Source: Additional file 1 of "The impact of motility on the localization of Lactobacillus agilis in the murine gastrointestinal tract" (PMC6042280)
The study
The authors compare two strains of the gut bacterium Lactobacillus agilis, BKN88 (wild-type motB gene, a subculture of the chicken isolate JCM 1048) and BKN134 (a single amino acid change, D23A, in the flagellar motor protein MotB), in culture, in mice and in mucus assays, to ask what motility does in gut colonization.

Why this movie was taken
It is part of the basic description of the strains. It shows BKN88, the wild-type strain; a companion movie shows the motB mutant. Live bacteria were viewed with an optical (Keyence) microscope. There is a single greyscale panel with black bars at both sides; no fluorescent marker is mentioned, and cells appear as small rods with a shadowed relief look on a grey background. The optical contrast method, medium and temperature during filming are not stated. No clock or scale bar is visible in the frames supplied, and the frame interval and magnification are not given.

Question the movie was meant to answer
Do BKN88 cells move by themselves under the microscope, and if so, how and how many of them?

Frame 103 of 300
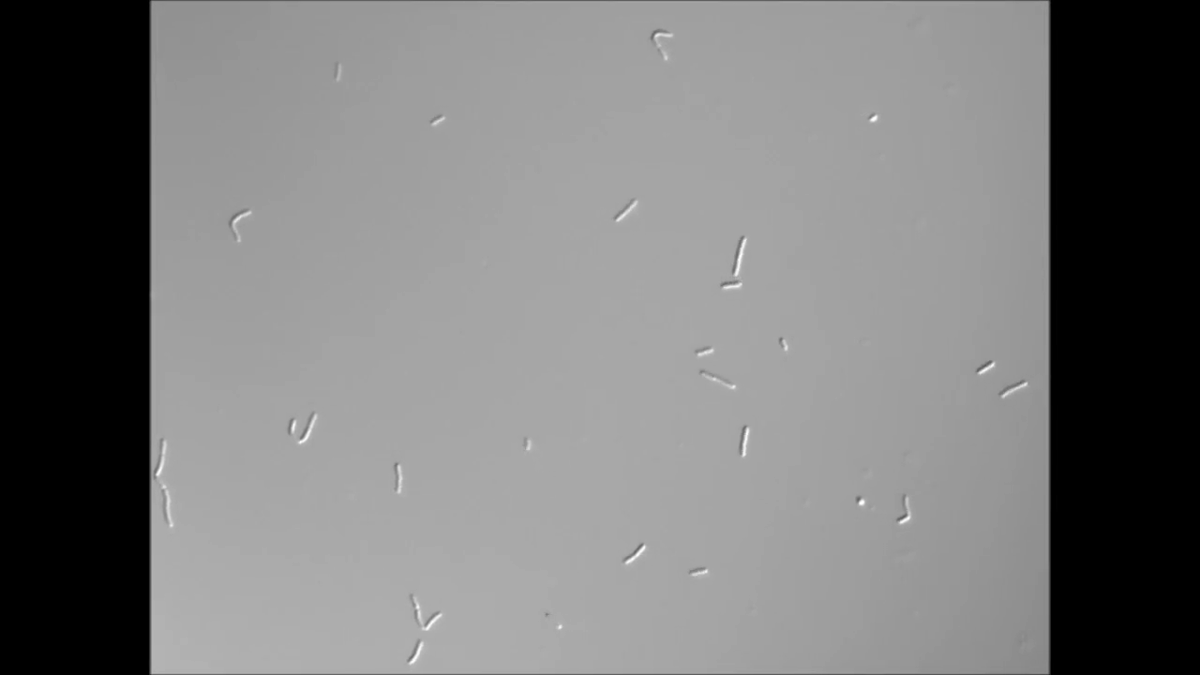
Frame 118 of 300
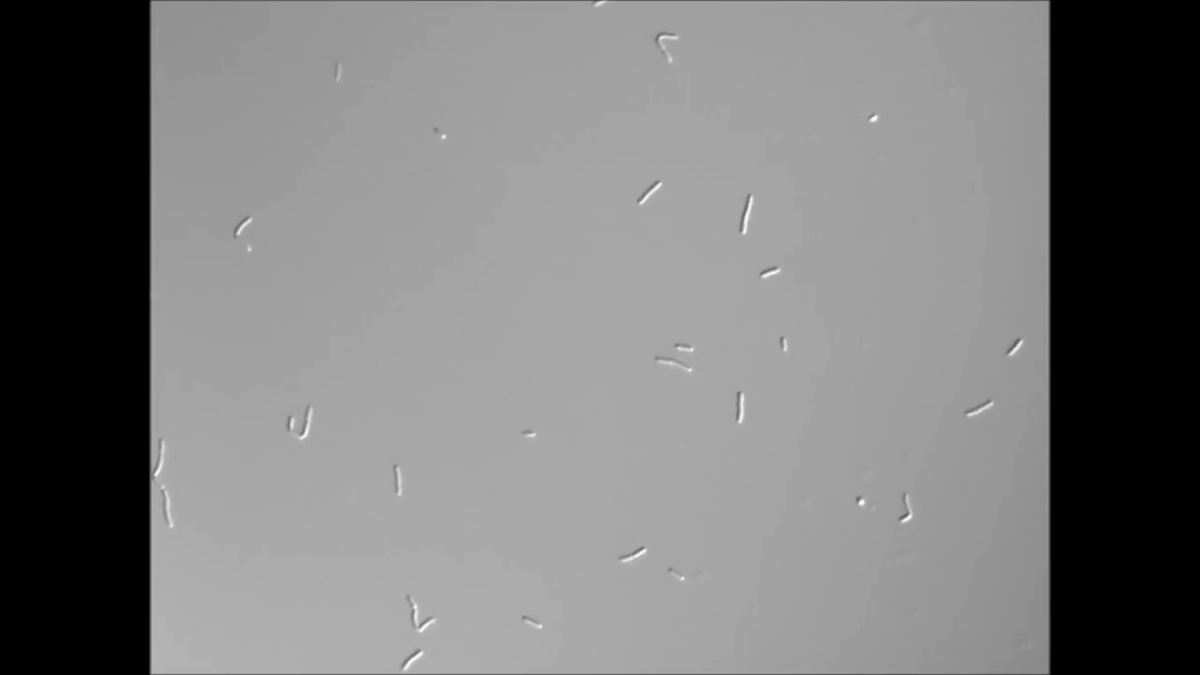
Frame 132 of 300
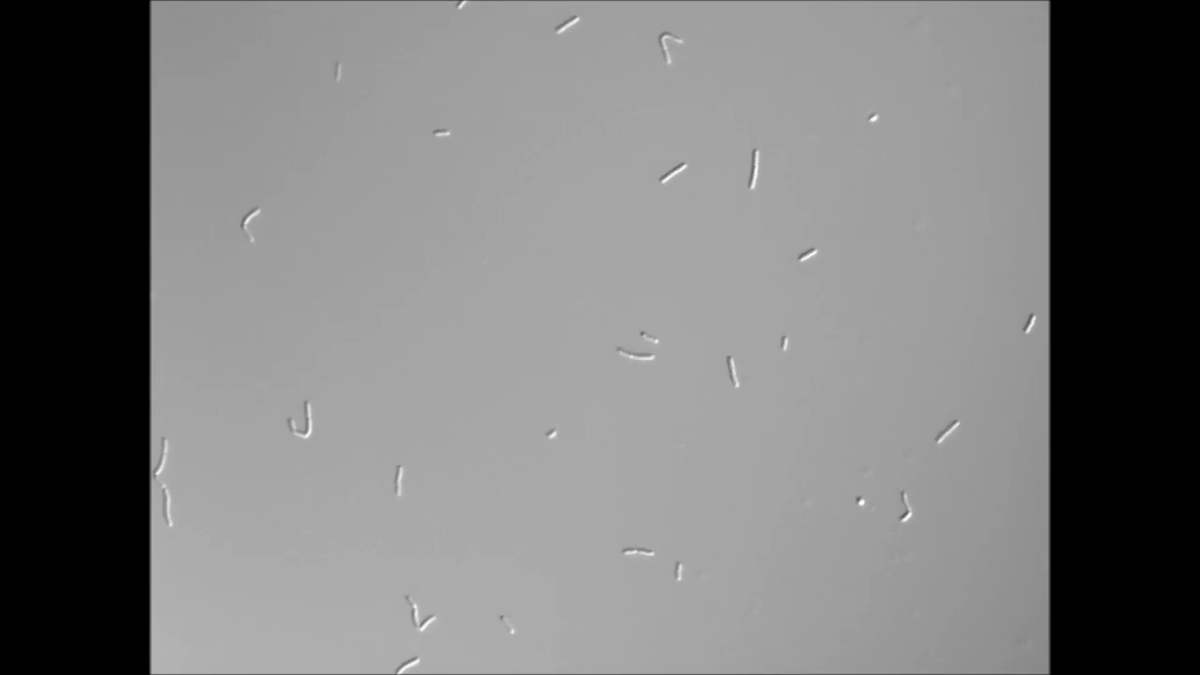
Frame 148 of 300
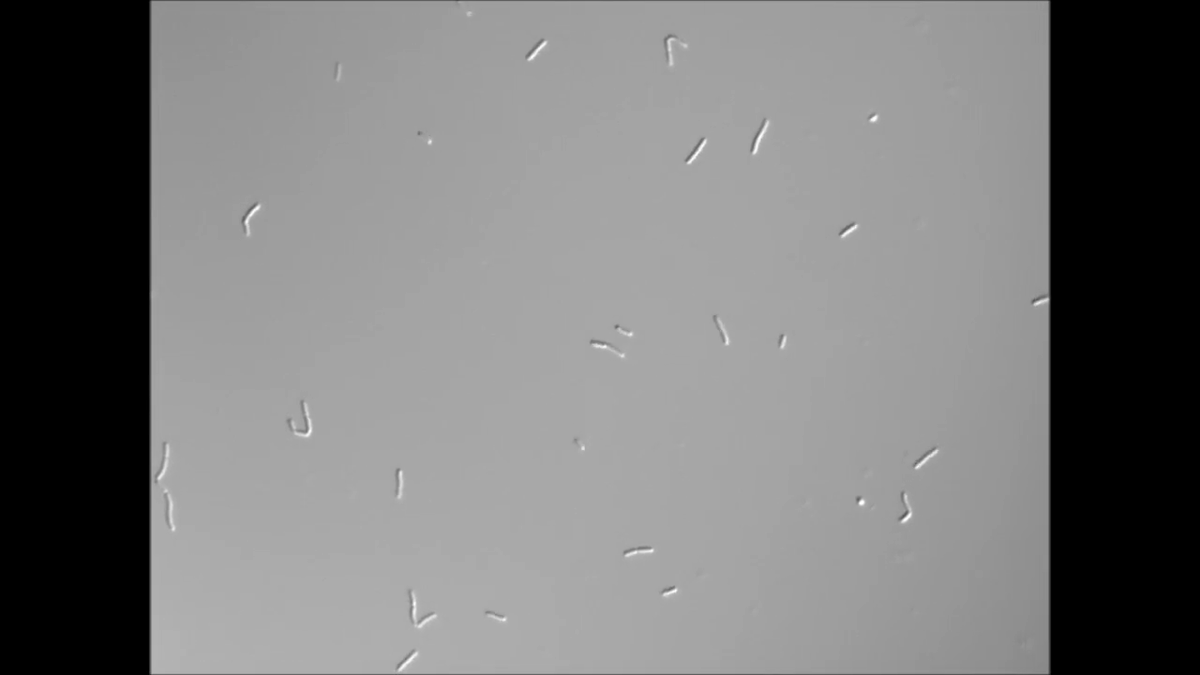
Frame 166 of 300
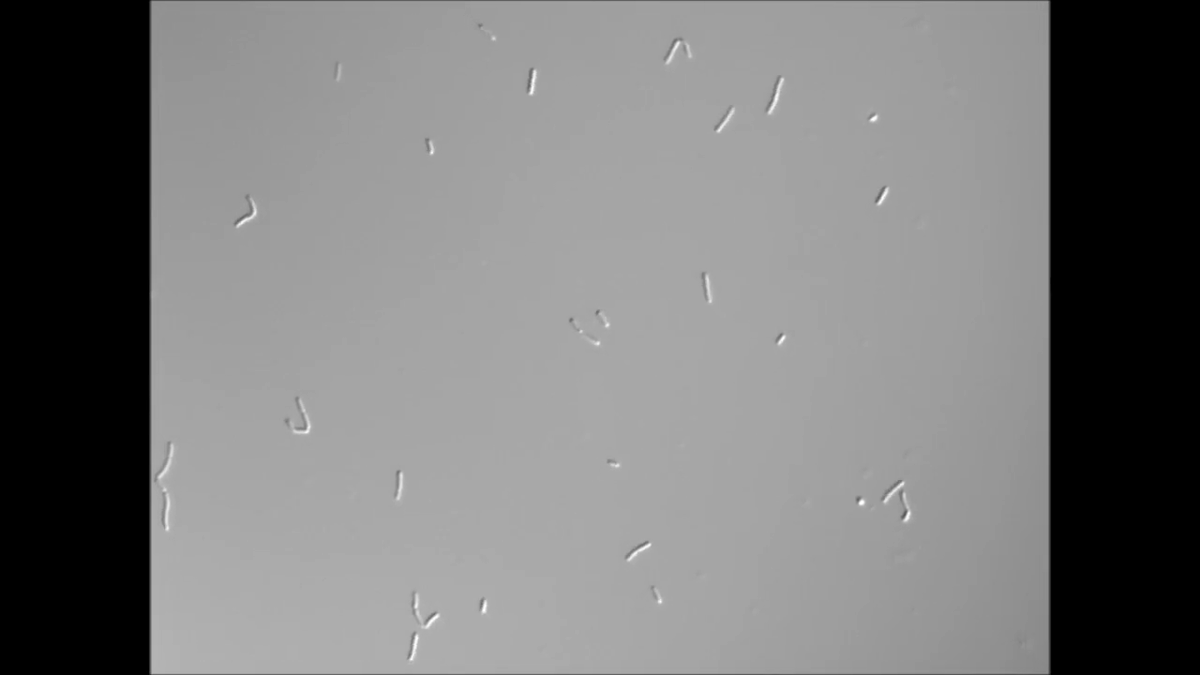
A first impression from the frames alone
The chain and the short rod seem to match speed while side by side, and the chain slows to do it. Seen: by rough position estimates, the chain approaches at well over its companion's speed (86-118). It then runs beside it less than one chain length away, and both are slowest at about 137-154. There the chain covers less than half its usual distance per frame, and it recovers once the rod falls behind (166-194). A nearby rod swimming upward shows little slowing over the same frames, so a timing fault is unlikely. The long upper rod and its neighbour dip more mildly. Inference: hydrodynamic coupling, transient flagellar entanglement, or extra drag while the chain is bent. The notes took the equal speeds at 118-132 as evidence that thrust matches drag; some of that equality may be coupling.

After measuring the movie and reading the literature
Bacterial chain probably slows without its neighbour's help
A swimming pair of joined bacteria slows to less than half speed beside another cell, but its body also rolls more slowly, and it slows again, less deeply, when alone, so a change in its own propulsion is more likely than a pull from the neighbour, though one encounter cannot settle it.

Does a two-cell chain of Lactobacillus agilis slow because another cell swims beside it? The limits come first: there is one encounter, the flagella are invisible, and cell height is unknown, so the cause itself is untested. What can be asked is whether the slowing needs the neighbour.

I tracked cells through 293 unique frames after removing seven repeats. The chain swims at 3.1-3.45 px/frame as it catches and runs beside a short rod, falls to 1.47 at frames 137-153, and recovers to 3.0-3.15 by 166-194. The companion is also slow at 137-153 (1.44), while an upward swimmer holds 2.6-2.7, so timing is sound.

The tie to the neighbour is weak. The pair is within 25 px from about frame 80 to 190, yet the chain is at full speed for most of that time, and regains 3.1 with the rod still 4-11 px away. Their speeds correlate no better than shifted controls (0.14 against 0.02+/-0.33). The chain slows again at about frames 196-245 with nothing segmented within 34 px. Among three other resolved swimmers, one, a long rod, falls to half its median at frames 141-152 with nothing within 40 px; two never dip.

A second signal points to propulsion. The bent chain flips its bend as it rolls. Roll is 0.22 per frame in fast swimming, near or alone, 0.090 in the encounter dip and 0.101 in the solo one. Roll and speed fall together in four of four resolved swimmers (rho 0.61-0.83). Body roll balances flagellar torque, so I infer a temporary change in the flagella: fewer engaged, a split bundle, or a wrapped one. Bend size and apparent length are unchanged, against bend drag and tilt.

Several measurements go the other way. The encounter dip (0.45 of the chain's median) is deeper than its solo dips (0.67, 0.71), and at similar roll the chain moves less near the rod (1.74 against 2.27). Speed correlates weakly with separation (0.27). A partial neighbour effect, entanglement or a nearby wall is not excluded. The chain travels further per roll when slow (21.3 against 15.6 px), but the rod does not clearly do so (14.4 against 13.4), so a distinct 'gear' rests on one chain.

The source-paper passages read and all four figures contain no single-cell swimming analysis. The nearest paper opened is on Pseudomonas putida, which swims about twice as slowly with wrapped flagella. What remains new is modest: coupled slowing of roll and speed in one chain and one rod of L. agilis.

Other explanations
1. Hydrodynamic coupling as the main cause. For: the deepest chain dip falls in the encounter, both cells slow together, rho 0.27 with separation. Against: full speed at 4-25 px before and after; solo slowing in 2 of 4 swimmers; rod 7 reaches a similar relative depth (0.50) at 40 px or more. 8%. As a smaller added effect: about 30%, untestable with one encounter.

2. Transient flagellar entanglement. For: close approach (3-6 px) near frame 143; would slow roll as well. Against: slowing begins by about frame 124-132 at 12-16 px; approaches to 3-4 px at about 158 and 181 start no new dip. Flagella can outreach the body, so not excluded. 10%.

3. Extra drag while bent. Against: bend alternates in projection with each roll; rms 24.3 degrees fast, 25.3 near dip, 24.9 solo dip; speed vs |bend| rho 0.01. Under 2%.

4. Timing or tracking fault. Against: repeats removed; tracks 13 and 9 keep speed; overlays correct. Under 2%.

5. Tilt out of the focal plane. Against: apparent length 39.7, 39.2, 39.1 px. About 2%.

6. Wall proximity raising drag on body and roll together. Height unknown, not excluded. About 10%, partly overlapping.

7. Aliased roll rate. Period 4.5 frames is resolved in consecutive crops, and speed rises with measured roll, opposite to aliasing. Small.

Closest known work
NEAREST: PMC5711944 (opened, passages; Pseudomonas putida). Cells swim about twice as slowly with flagella wrapped round the body, and the pull-to-wrapped change has an average turning angle of 0 degrees. Same: two speed levels without reversal. Differs: polar tuft, labelled flagella; L. agilis is peritrichous and its flagella are unseen. Left as new: slowing with slower roll, without reversal, in one chain and one rod of L. agilis.

PMC6126814 (opened, passages; Salmonella): v proportional to body angular velocity, and v per rotation as a bundle measure; population averages, not switches in one cell.

PMC7940165 (opened, passages; simulation of long B. subtilis-like cells): one-, two- and other-bundle states with wobble; possible mechanism only.

PMC3747275 (opened, passages; simulation): bundle slippage and unbundling under unequal torque.

PMC7326100 (opened, passages; E. coli): jammed cells rebundle and reverse; the chain neither stops nor reverses.

PMC4802830 (opened, passages): BKN88 is peritrichous and nearly all exponential cells move; no kinetics in the passages read.

PMC3917375 (search listing only): a lead, not tested. A search for two-bacterium encounter experiments returned no direct match.

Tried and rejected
A 2x-gain sheet saturated; background-subtracted crops replaced it. A check gave no output and a check failed on a repeated frame; both were rerun. Not used: chain speed near frames 36-50 (low-contrast end missed), track ends at borders, the companion's late track, track 9's dip near 96 (it crosses track 7). Roll of short rods 9 and 11 was too weakly resolved. 'Further per roll in the slow gear' as a general rule was dropped: 1 of 2 cells with slow episodes supports it. Neighbour distance was rechecked against every segmented object, not only tracked cells, and the solo episodes stayed isolated. Absolute time and length are untestable: no clock or scale bar. Tracks are autocorrelated, so p-values are not used as evidence.

